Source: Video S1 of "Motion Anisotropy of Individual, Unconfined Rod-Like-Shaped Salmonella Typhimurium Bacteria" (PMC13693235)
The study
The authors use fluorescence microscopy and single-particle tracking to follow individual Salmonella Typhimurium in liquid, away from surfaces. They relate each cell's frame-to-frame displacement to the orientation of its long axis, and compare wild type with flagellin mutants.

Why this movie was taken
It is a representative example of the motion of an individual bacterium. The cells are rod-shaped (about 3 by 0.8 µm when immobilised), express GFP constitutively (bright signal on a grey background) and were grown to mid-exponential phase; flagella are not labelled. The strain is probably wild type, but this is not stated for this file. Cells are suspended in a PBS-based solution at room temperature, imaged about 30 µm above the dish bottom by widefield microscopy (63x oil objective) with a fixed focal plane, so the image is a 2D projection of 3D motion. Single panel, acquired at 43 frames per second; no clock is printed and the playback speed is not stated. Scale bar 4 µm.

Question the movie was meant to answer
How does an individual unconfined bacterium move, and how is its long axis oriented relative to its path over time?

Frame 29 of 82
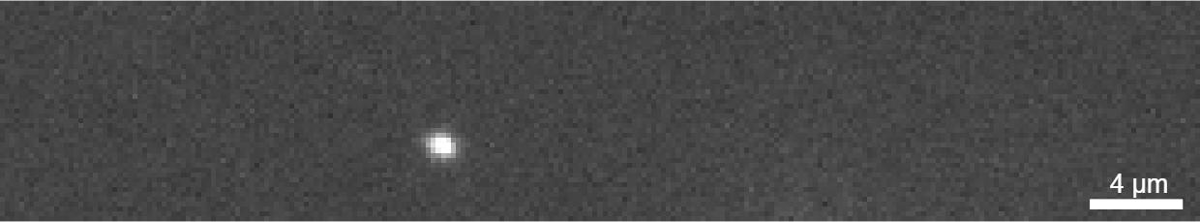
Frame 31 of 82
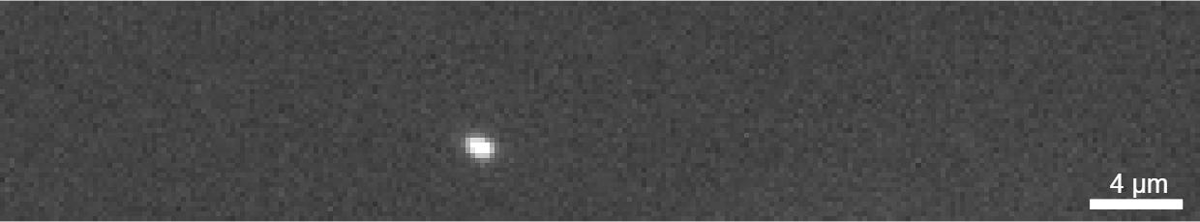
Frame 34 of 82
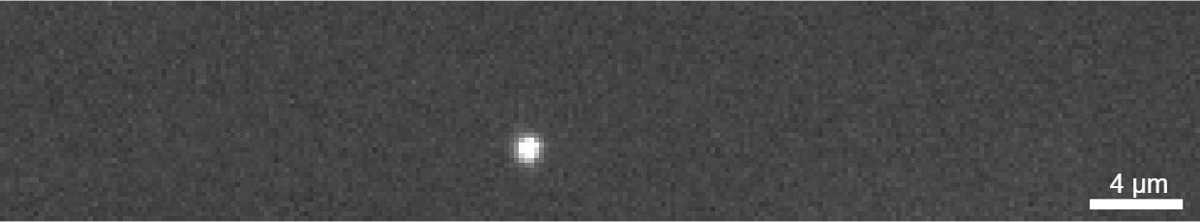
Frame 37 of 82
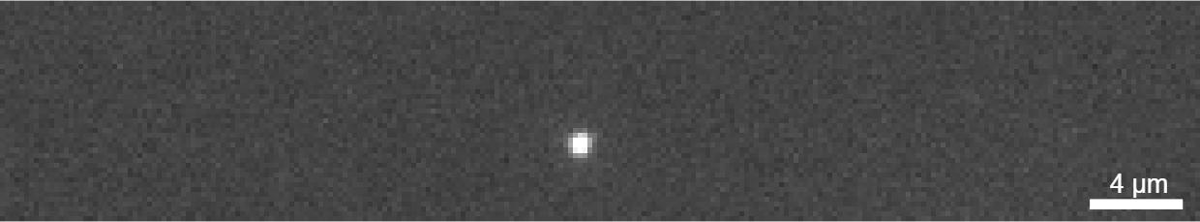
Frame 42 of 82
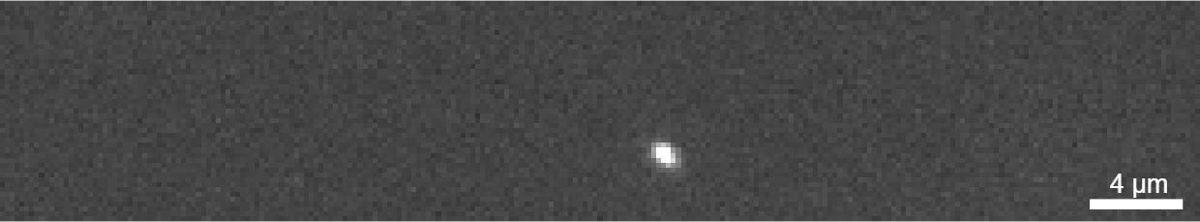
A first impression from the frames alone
The projected body axis is decoupled from the swimming direction while the mean course stays nearly straight. Seen: the GFP oval lies near the path (frames 54, 58), leans to one side (42, 50, 56), leans to the other (44, 51, 68) and stands almost across it (61), while the cell keeps advancing at roughly 30 µm/s (assuming one acquired frame per movie frame). My notes found no detectable axis preference (mean cosine of twice the angle 0.05 ± 0.14, 25 images). Established: a rod has less drag along its length, and a bundle usually pushes it roughly lengthwise, so alignment is the simple expectation. Inference: the bundle axis, not the body axis, sets the course, and the body is carried at a large, changing angle, as expected if the flagella push off-axis or from the side of a stubby cell. If so, displacement relative to the body axis measures body-bundle geometry as well as drag anisotropy. The ovals are only a few camera pixels long and partly saturated, so single angles are weak evidence; the repeated opposite leans are stronger.

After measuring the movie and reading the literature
Swimming Salmonella wobbles widely while travelling straight
One Salmonella cell swims almost straight at about 30 µm/s while its body appears to point in ever-changing directions, sometimes nearly sideways; this is real in the images, and the source paper already presents this very movie as its example of a moving cell with low alignment.

Does this bacterium travel without pointing along its path? For this one cell, yes. Over 40 of 40 frames (29-68) it covers 27.4 µm at about 30 µm/s on a course that wanders by 7° (SD), while its apparent long axis takes every direction: mean cos2φ is -0.11±0.11 over all frames, 0.05±0.14 over the 26 more elongated and 0.18±0.16 over the 18 clearest. Strong alignment is excluded; a weak preference is not. The leans the first reader listed are there, except frame 44, only 11° off the path.

What could not be tested comes first. Flagella are unlabelled, so the proposed cause, a bundle that sets the course and pushes the body off axis or from the side, is not visible. No wobble period is detectable in this movie. A fixed cone about the path fits poorly at every angle, though 60-70° is least bad; nearly even sampling of a short rod's orientations comes closer.

The main worry was a round, clipped spot made oval by noise. Simulated round spots have aspect ratios near 1.03-1.06 (99th percentile at most 1.14); the cell's median is 1.21. Simulated rods of similar elongation have their axis recovered within 2-3°, and a fit that ignores clipped pixels gives the same axes. Motion blur would fake alignment, not hide it. The roundest frames remain uninformative.

The same method finds alignment where it exists. Of three swimmers tracked at 250 fps, two are aligned: si_005, last 43 frames, cos2φ 0.91; si_007, 0.65, swinging mostly within ±45° at roughly 20-30 Hz. One, si_006, swings widely while advancing (0.15; 24% of elongated frames beyond 60°) but without a dominant frequency. A wobble near 20 Hz would be sampled about twice per cycle at 43 fps, which would explain abrupt flips here; that step is inference.

The best account is wide wobble of a motile cell with a short projected body. Off-axis pushing by the bundle is the published cause of wobble in Salmonella (PMC6126814), so the interpretation is plausible but only partly supported.

The core finding is not new. The text names Videos S1-S3 as active cells with no notable alignment, describes the failed drag expectation, and concludes that opening angles run from full to no alignment. Figure S15 plots this exact track as its low-alignment example; Figure S16 shows 110-161° corridors at 250 fps, wider than my tracks of two of those movies.

One question remains: by my measure 0 of 40 frames reach the 1.75 aspect ratio the paper states for opening angles. Methods differ, so this is not shown to be an error.

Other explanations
1) Round or defocused blob with noise, saturation or motion blur: about 4%. Against: simulated null 99th percentile at most 1.14 versus a real median of 1.21; path blur would create false alignment (cos2φ 0.87), not its absence. For: the roundest frames are uninformative, and the shot noise of the camera was assumed, not known.
2) Irregular or random rotation of a nearly round swimmer, without regular precession: about 14%. For: no period, near-isotropic sampling. Against: orientation is almost uncorrelated after 23 ms here, versus 0.50 after 24 ms in one passive cell; that control is a single, more elongated cell, so the comparison is weak. 
3) Repeated tumbles: about 3%. Against: net speed 30.2 versus path speed 32.2 µm/s and a steady course.
4) Fluid drift carrying a passively rotating cell: about 4%. Against: the authors classify track C as active, in drift-corrected tracking, and 30 µm/s is high for convection (inference). The crop holds no in-focus second cell, so this was not checked directly.

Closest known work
PMC13693235 (opened): the same movie, same claim, same contrast with the drag expectation; it does not name bundle-body geometry as the cause. Nothing of the core observation is left as new. PMC6126814 (opened by passages): Salmonella hook-length study stating that the bundle pushes the body off axis and causes wobbling; population-averaged body angular velocity, no per-cell opening angles. PMC12173490 (opened by passages): simulated E. coli wobble angle between body and bundle varies regularly from zero to a maximum; quotes measured body rotation of 23±8 Hz; a model, not Salmonella. PMC7214458 (opened by passages): wobble amplitude measured per E. coli cell in channels; confined. PMC7940165 (abstract only, not opened): flagellar arrangement and swimming in simulated B. subtilis-like cells.

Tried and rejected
Wobble period at 43 fps: orientation p=0.88; lateral position peak 20.4 Hz, p=0.26; neither detected. Link between lean and sideways shift: none at zero lag (rho -0.17, p=0.29); one of seven lags gave p=0.002 (lag 3, rho 0.49), not expected by any model and not relied on. Fixed-cone precession: does not fit well at any angle. The two other 43 fps movies: automatic brightest-object tracking gave noisy angles, so they are used by eye only. si_006 at 250 fps: no dominant orientation frequency (largest single component 7% of power), so its wide swings are not a clean periodic precession in my track.

